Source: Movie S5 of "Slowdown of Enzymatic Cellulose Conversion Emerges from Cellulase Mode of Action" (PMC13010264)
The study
The authors use time-lapse atomic force microscopy (AFM) in liquid, together with biochemical assays, to compare how two enzyme systems degrade crystalline bacterial cellulose: free cellulases of the fungus Trichoderma reesei and the cellulosome, a multi-enzyme complex on a scaffold protein, of the bacterium Clostridium thermocellum.

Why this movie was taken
It is one of two cellulosome movies, and follows an elementary unit of one bacterial cellulose fibre (from Komagataeibacter xylinus). The fibre lies on graphite (HOPG) in buffer at 35°C. The setup is described as that of Movie S4, where cellulosomes (10 μL at 100 μg/mL) were added to start the reaction and the step size was 2 nm/pixel. There is one panel. No fluorescent marker is used: colour is surface height, from dark blue (low) through orange to white (high), with a 15 nm scale. The printed clock (h:min:s) runs from 00:00:00 to 01:26:19 over 17 frames, about 5 min apart on average. Scale bar 100 nm.

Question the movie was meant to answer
Does the shape or height of the cellulose fibre change over time with the cellulosome present, and if so where, when and in what way?

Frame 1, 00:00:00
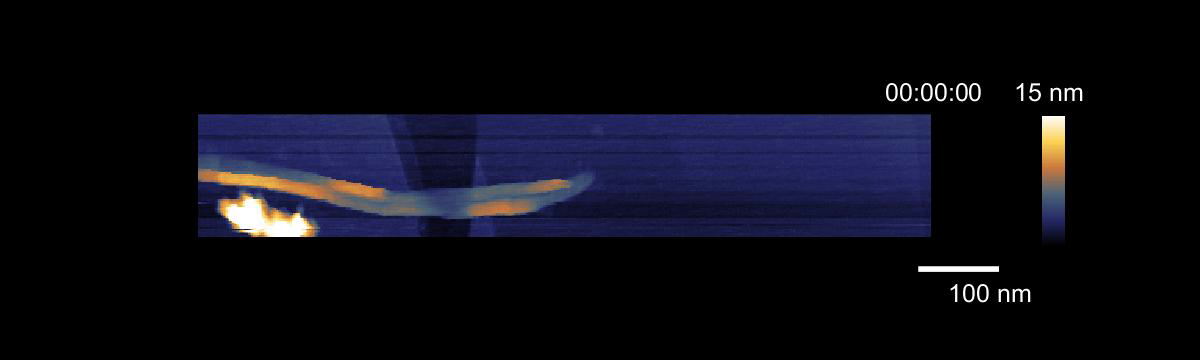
The substrate here is a single elementary unit of *Komagataeibacter* cellulose, in which parallel β-1,4-glucan chains are hydrogen-bonded and stacked into a crystal that few enzymes can penetrate. In other work, the *C. thermocellum* cellulosome anchors to such crystals through a cellulose-binding module on its scaffoldin. The scaffoldin also carries, through nine cohesin sites that grip dockerins, about nine enzymes (PMC5069625): endoglucanases that cut chains internally and processive enzymes such as Cel48S that thread along a chain and release mainly cellobiose. Keeping them together concentrates attack: in earlier AFM work the cellulosome cut fibres across, whereas free fungal cellulases stripped and thinned them (PMC8576811). The experiment asks whether that attack thins, narrows, splits or shortens the fibre, and where.

At the start the fibre is continuous, with about 490 nm in view and one free, tapering end. Along much of its length a taller strand, standing roughly 7–9 nm above the graphite (which itself reads about 2.5 nm on the scale), runs beside a lower one, and the taller side switches near the free end, so the unit is probably a bundle or a twisted ribbon. Its lower middle stretch crosses a depression in the graphite, so that dip need not mean digestion. Beside the fibre, away from its free end, sits a lobed mass about 120 nm long and over 15 nm high. It could be clustered cellulosomes, but height alone cannot identify it, and no erosion is evident yet.

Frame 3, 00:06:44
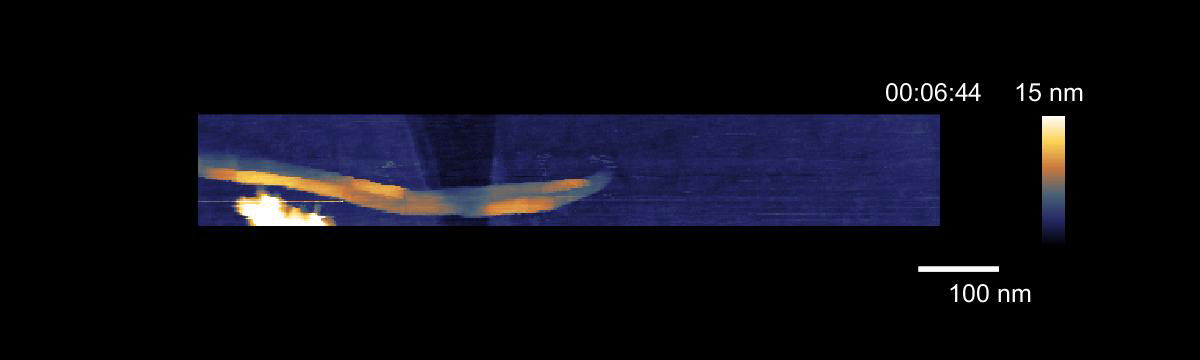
The crystal is holding its form through the first seven minutes, with no sign that the cellulosome has opened or eroded it. The free end keeps its taper and stays about 140–150 nm beyond the graphite depression. The fibre, depression and neighbouring mass move together, so this is stage drift rather than shortening or sliding. Both strands persist, including the switch of the taller side, and the slightly greater height along much of the fibre is small enough to be levelling.

Loss of a few glucan chains could still go unseen, but no strand is being stripped away. Probably few complexes have engaged productively so far, as tight packing leaves few chains accessible. The tall mass keeps its lobes and remains separated from the fibre; if it is cellulosome, it is not visibly attacking this stretch. Faint, broken streaks now appear on the graphite near the fibre and its tip, possibly loosely held molecules dragged by the probe, though scanning noise could produce them too.

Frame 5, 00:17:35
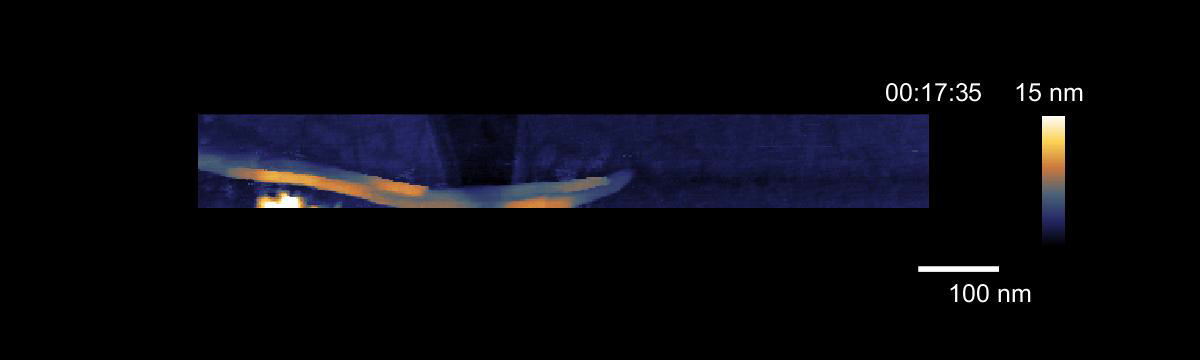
The crystal still resists attack at nearly 18 minutes, with no strand opened, narrowed or shortened. The fibre's free end still lies about 140–145 nm past the graphite depression, and the blunt ends of the taller segments keep their spacing, so no segment has visibly receded as stripping from an end would require. The taller strand reads perhaps 1 nm lower, including near the tip, but the drop runs along much of the fibre and the graphite also reads lower. A levelling offset therefore explains it better than local digestion, though removal of a thin surface layer is not excluded.

The lobed mass has not been consumed: the shorter scan cuts it off, along with the fibre's lower edge over the depression, and the lobes still in view have not touched the fibre. Faint, low patches now lie on the graphite beside the fibre and near its tip, possibly adsorbed protein. If these are cellulosomes, their presence has not yet produced visible erosion.

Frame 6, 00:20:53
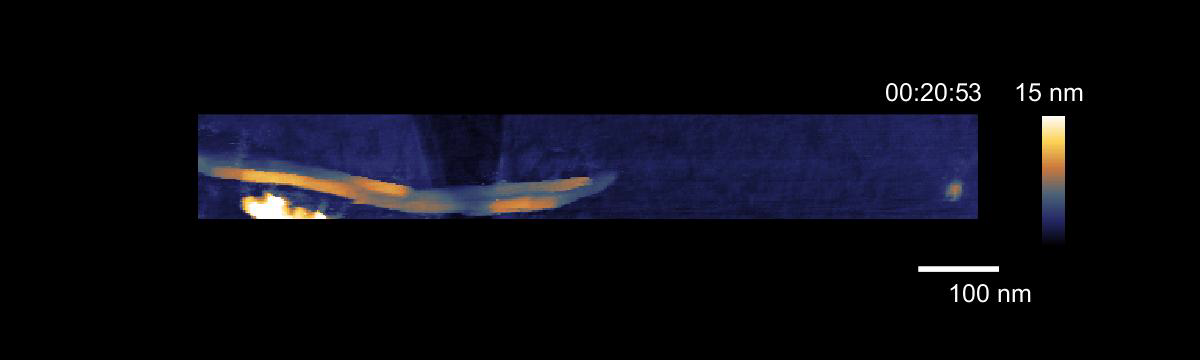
The crystal is still intact at nearly 21 minutes, and the cellulosome has not visibly cut, split or shortened it. Its tip again lies about 140 nm past the graphite depression, and the blunt ends of the taller segments have kept their spacing. The lower edge, back in view over the depression, is unbroken. Measured from the graphite, the taller strand still stands about 8–9.5 nm high, the same as in the previous scan, so the earlier drop was levelling and not surface loss.

A compact particle, roughly 20–25 nm across and about 6 nm above the graphite, lies about 420 nm beyond the tip. It is not a new arrival: it already stood at the edge of the scan at 00:14:05, and only drift and a shorter scan hid it at 00:17:35. Its size would suit a single cellulosome, but a cellulose fragment or protein aggregate is also possible, and it is too far away to act on this fibre now. The lobed mass remains separate from the fibre.

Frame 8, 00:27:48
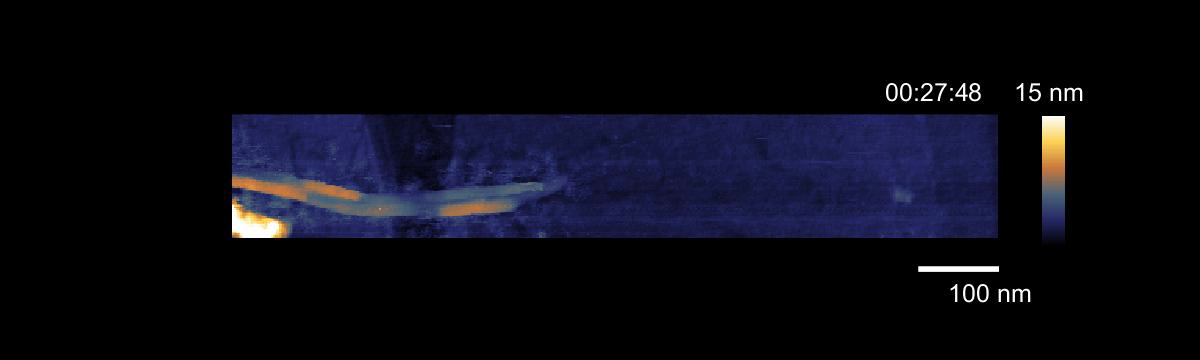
The crystal has begun to lose height, the first change that levelling cannot explain, because the graphite reads only about 0.2 nm lower than at 00:20:53. Near the free end the upper strand has dropped from about 6 to 4.5 nm above the graphite over some 40–60 nm, and the tall stretch of the lower strand beside it from about 7.7 to 6.4 nm. The tallest stretch beside the lobed mass has also dropped, from about 9.5 to 7.5 nm, and the segments between have lost 0.5–1 nm. Most of this came after 00:24:20.

Length is nearly unchanged: the tip lies about 140 nm past the depression, and the taller segments keep their ends and spacing. The loss therefore runs across the surface, as if glucan layers were being taken off the top, and is not retreat from the end. More low, grainy patches lie by the fibre and its tip, probably loosely held cellulosomes, though none is seen removing material. Some caution is needed because the distant particle, still about 420 nm away, has also fallen, from about 6 to 3 nm, so altered probe contact could contribute to part of the drop.

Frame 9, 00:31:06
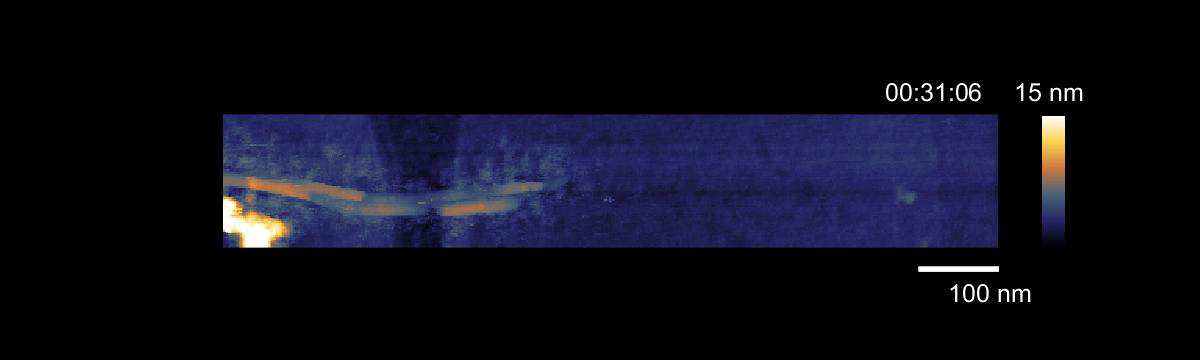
The crystal is now losing a surface layer in a sharply bounded piece, while the rest of it keeps thinning. Away from the free end, the 35 nm or so of taller strand still in view has fallen from about 7.5 to 5 nm above the graphite, leaving a vertical step to the neighbouring segment. A particle roughly 10–15 nm across has appeared exactly at that step, between fibre and lobed mass. It could be a cellulosome at its attack site; in earlier work complexes sat stably at attacked places and removed material over about 30 nm of fibril (PMC8576811). Its identity is still unknown, and it is not seen removing anything.

The segment between that step and the depression has lost 1–1.5 nm, the lower strand's tall stretch about 1 nm. The free end stays thinned: its upper strand still stands 4–4.5 nm high, because the graphite reads 0.7 nm higher here and makes the strand look partly restored. The taper is fainter but still reaches about 130 nm past the depression, so shortening is not yet clear. Grainy patches have spread alongside the fibre, from about 5% to 16% of the graphite next to it and none far away, as expected if enzyme gathers near its substrate.

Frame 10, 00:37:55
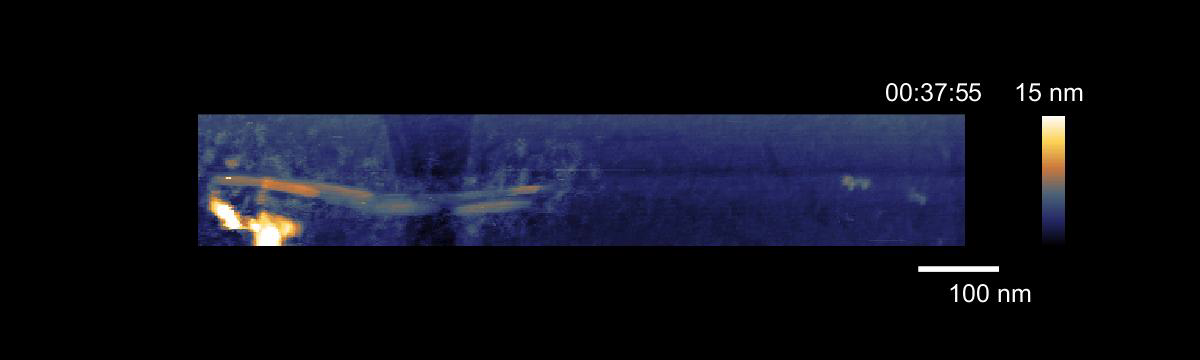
The crystal is being shortened at its free end and thinned along its length. The pale taper beyond the upper strand has gone or sunk below the surrounding grain: the strand now ends about 100 nm past the depression, against 130–140 nm before, and its last raised 20 nm has dropped from about 4 to 2 nm. The segment between the lobed mass and the depression has fallen to about 4.7 nm above the graphite, and the lower strand's tall stretch likewise, although a brighter graphite baseline partly hides this. The dip over the depression has deepened a little, to about 2.6 nm above its floor, but the strand there is still joined.

The step away from the free end holds its place beside the same particle, so that layer was not eaten progressively along the chains.

Drift now shows the opposite end. The fibre ran past this spot at 00:24:20, about 6 nm high, and bare graphite lies there now, so at least 20 nm was cut off or digested while out of view. About 415 nm of fibre remains, against at least 540 nm in view at 00:17:35.

The lobed mass has parted into two lobes joined by low material; loosening enzyme or pushing by the probe would both fit. A two-part particle has newly settled on distant graphite, beside the one that was there earlier.

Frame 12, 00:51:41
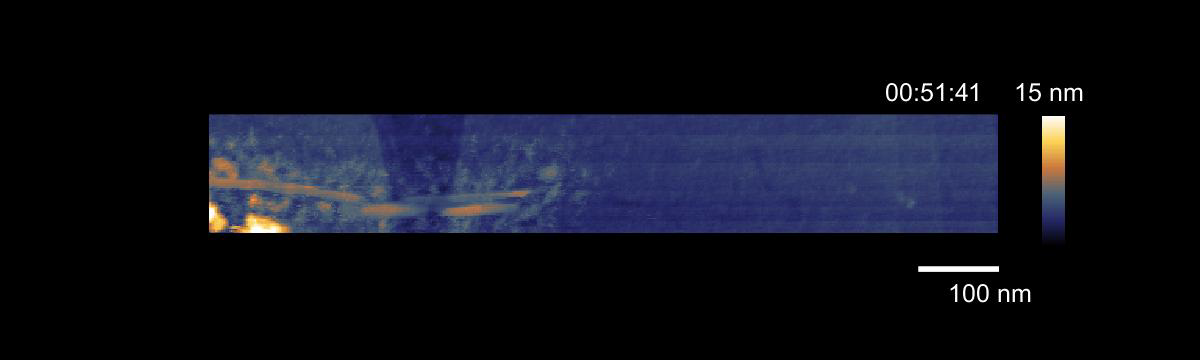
The crystal has lost another whole surface layer, and its taller strand is now thin and even. By 00:44:31 the last tall segment, about 70 nm long between the step and the depression side, fell from about 6 to 4–4.5 nm above the graphite; both its edges had stayed in place until then. By 00:51:41 the strand reads about 3.5–4 nm throughout, half or less of its early height, although the graphite reads 0.7 nm higher and makes it look taller. Removal in one drop resembles the discrete height steps reported for the cellulosome, in contrast to the steady loss with free cellulases (PMC8576811). No enzyme is seen doing it.

The lower strand's tall stretch has held at about 5 nm but is wearing down toward the free end, from about 4.6 to 3.7 nm. Over the depression a notch is deepening, now about 2 nm above the floor against 5 nm on either side. The free end has retreated a further 10 nm, to about 90 nm past the depression.

More particles, 10–30 nm across and 4–6 nm above the graphite, stand beside the fibre, probably cellulosomes gathering near substrate. A hooked cluster touches the strand near the lobed mass, and the particle at the former step stays put. The two-part particle on distant graphite has almost vanished while its neighbour remains, so some adsorbed material is weakly held or swept off.

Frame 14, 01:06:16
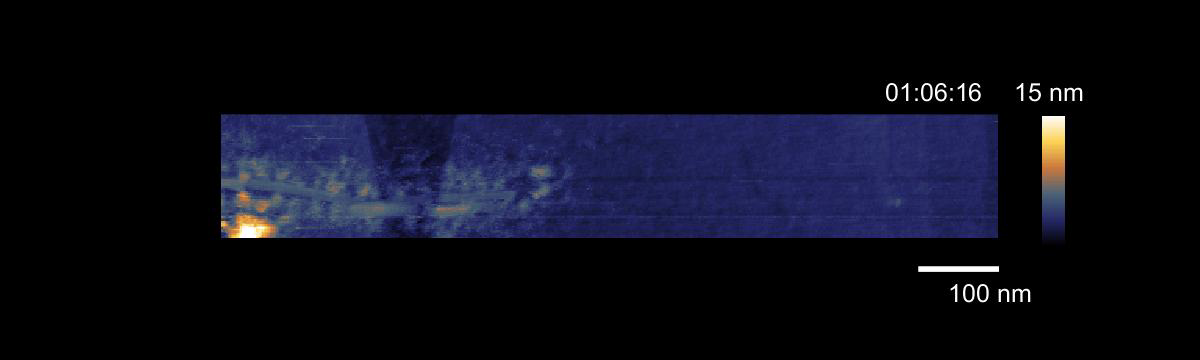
The crystal is being cut across. By 00:59:29 the notch in the lower strand over the graphite depression has deepened to the level of the grainy floor, leaving a break about 10 nm wide, and at 01:06:16 it persists; only a faint remnant of the upper strand still crosses beside it, under 2 nm above the floor. The fibre already dipped here, so this was probably a thin or disordered place where attack could get through.

The free end is also retreating. The upper strand there has thinned from about 4 to 2.5 nm and now stops about 80 nm past the depression, with bare graphite just beyond where it once stood 6 nm high: a loss of some 55–60 nm since the start. The tallest part of the lower strand has shrunk from about 60 to 40 nm, chiefly on its tip-facing side, so it is being worn back from that side.

The strand nearest the lobed mass has changed least, by about 0.5–1 nm, to 3–4 nm; most of its apparent fall is the graphite reading 1.2 nm lower. The probable cellulosomes are rearranging: the hooked cluster touching the strand has gone, leaving smaller particles that overtop it, while two stand out beyond the new end, on or beside ground the old tip covered. None is caught removing cellulose.

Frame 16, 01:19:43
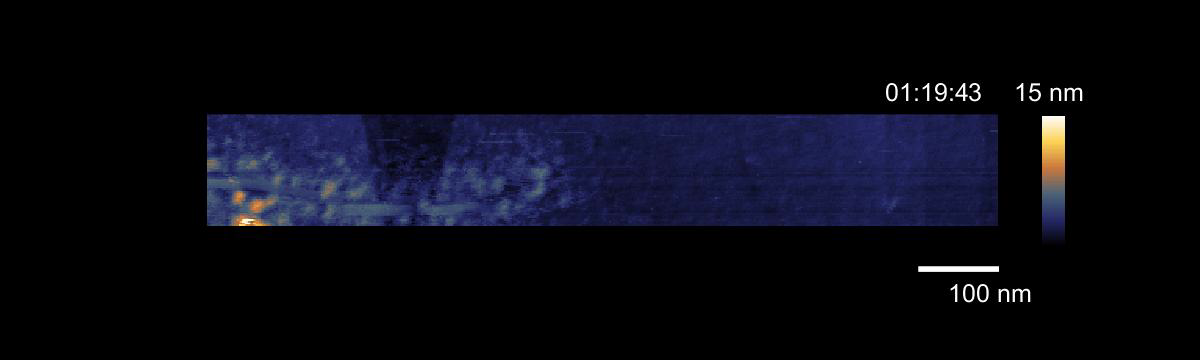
The cut through the fibre is completed in this interval, and the piece on the free-end side is wearing away. Over the depression both strands now read no higher than the grainy floor, so the faint upper-strand bridge has gone too. Beyond the break, the lower strand's tallest stretch has fallen from about 4.7 to 3.4 nm above the graphite, most of it by 01:12:52, and farther toward the tip it has sunk into the grain, as has the upper strand beside it.

On the other side of the break the lower strand has held at about 4.2 nm, and the strand nearest the lobed mass keeps 3–4 nm, so loss is now uneven: the fragment with the free end shrinks while the rest persists. The graphite reads about 0.8 nm lower, which exaggerates the change, but particles near the lobed mass have not fallen with it and still stand 7–8 nm above it, so levelling is not the cause. Removal of glucan is the best reading, though no complex is seen doing it.

The free-end piece merges with grainy patches, so part of it may be merely buried under protein, which now covers over a third of the graphite beside the fibre. The pair of particles beyond the new end has joined into a curved patch about 4 nm high.

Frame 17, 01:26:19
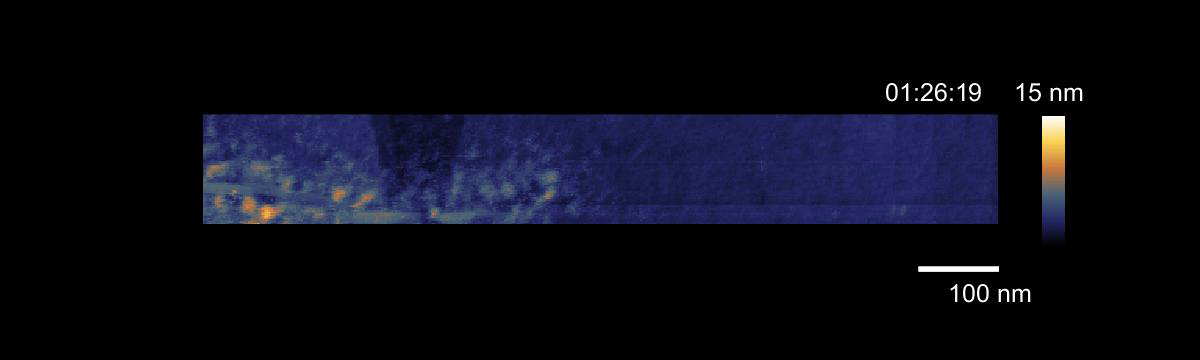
The crystal ends the movie thinned, shortened and cut, with little further loss in this last interval. The strand nearest the lobed mass stands about 2.5–4 nm above the graphite against 8–9.5 nm early on, the lower strand 3.5–4 nm on either side of the depression, and the break between its two pieces persists at floor level. The graphite reads 0.6 nm higher, so levelling does not account for the loss. Attack may be slowing because little tall surface remains, or because protein now hides what is left; softer or changed probe contact could contribute to some of the height difference but would not open a break.

The probable cellulosomes stay in place: most particles by the strand moved together with the depression, which is stage drift, and the one at the former step has been there since 00:31:06. A compact particle about 6 nm above the depression floor now stands out at the free-end edge of the break, perhaps a complex newly caught there.

The free-end piece lies among grainy patches, so its exact end cannot be measured, while distant graphite is nearly bare. Overall the fibre lost height in pieces and was cut at one place; enzyme gathered on it probably causes this, but no removal was witnessed.

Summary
A crystalline cellulose fibre exposes few glucan chains, so enzymes must attack from its surface, ends or defects. In other work, the cellulosome's scaffoldin binds the crystal and holds endoglucanases and processive cellulases together on it. Here the fibre was at first two strands, the taller 7–9 nm above the graphite, with a tapering free end, and it stayed unchanged to about 00:24:20. From 00:27:48, as low, grainy material, probably cellulosomes, gathered along it, the whole fibre began to thin. At 00:31:06 a bounded layer about 2.5 nm thick was gone beside a newly seated particle, and by 00:44:31 the last tall segment of that strand had dropped too, leaving about 4 nm. The free end's taper went by 00:37:55 and the end retreated some 55–60 nm by 01:06:16; at least 20 nm also went from the opposite end. A notch where the fibre dips into the graphite depression deepened to a break by 00:59:29, complete across both strands by 01:12–01:19. At 01:26:19 two low pieces remained, crowded by particles. Enzymatic removal of cellulose is the likeliest explanation, although no complex was caught removing any.

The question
Yes. Measured from the graphite, the taller strand falls from 8–9.5 nm to about 3–4 nm, mostly between 00:24 and 00:44 (compare 00:20:53, 00:31:06, 00:37:55 and 00:44:31). The loss comes partly as bounded segments that drop while their edges stay put. The lower strand's tall stretch beyond the depression falls from about 8 to 5 nm by 00:37:55 and to 3.4 nm by 01:19:43. The free end recedes (00:31:06 against 00:37:55 and 01:06:16), and the fibre is cut over the depression (00:51:41 against 00:59:29 and 01:19:43). Raw height readings mislead, because the graphite baseline shifts by up to 2 nm between scans. Width is hard to judge under adsorbed particles. Cropping, changing probe contact and the lack of an enzyme-free control in this movie limit certainty about cause. A companion cellulosome movie with the same clock shows a fibre dropping abruptly and opening a gap at 00:31:06, which supports the pattern.

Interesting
Loss in bounded drops and a cut at a pre-existing dip fit earlier work, in which the cellulosome attacked defects, removed height in large discrete steps and fragmented fibres, while free cellulases thinned them steadily (PMC8576811). One fibre cannot show that the dip was a defect. I am fairly confident of the break, less that the enzyme made it. Imaging stiffness along the fibre before adding enzyme would test whether cuts appear at soft places.

Particles crowd the fibre, covering almost none of the neighbouring graphite at 00:20:53 and nearly half by 01:26:19, while distant graphite stays nearly bare. Thinning began some 24 minutes in, as this crowding set in, and one particle stayed from 00:31:06 to the end where a layer had dropped. Attack may need enough bound complexes. My confidence is moderate for the timing and low for cause. Varying the dose, with catalytically inactive complexes or ones lacking the cellulose-binding module, would test it.

The lobed mass, over 15 nm high at first, parted by 00:37:55, and only its inner part was in view later. It could be an enzyme cluster supplying complexes, or cellulose debris being digested. My confidence is low, because cropping and probe sweeping also fit. Wider scans at lower force, with labelled enzyme, would separate these.

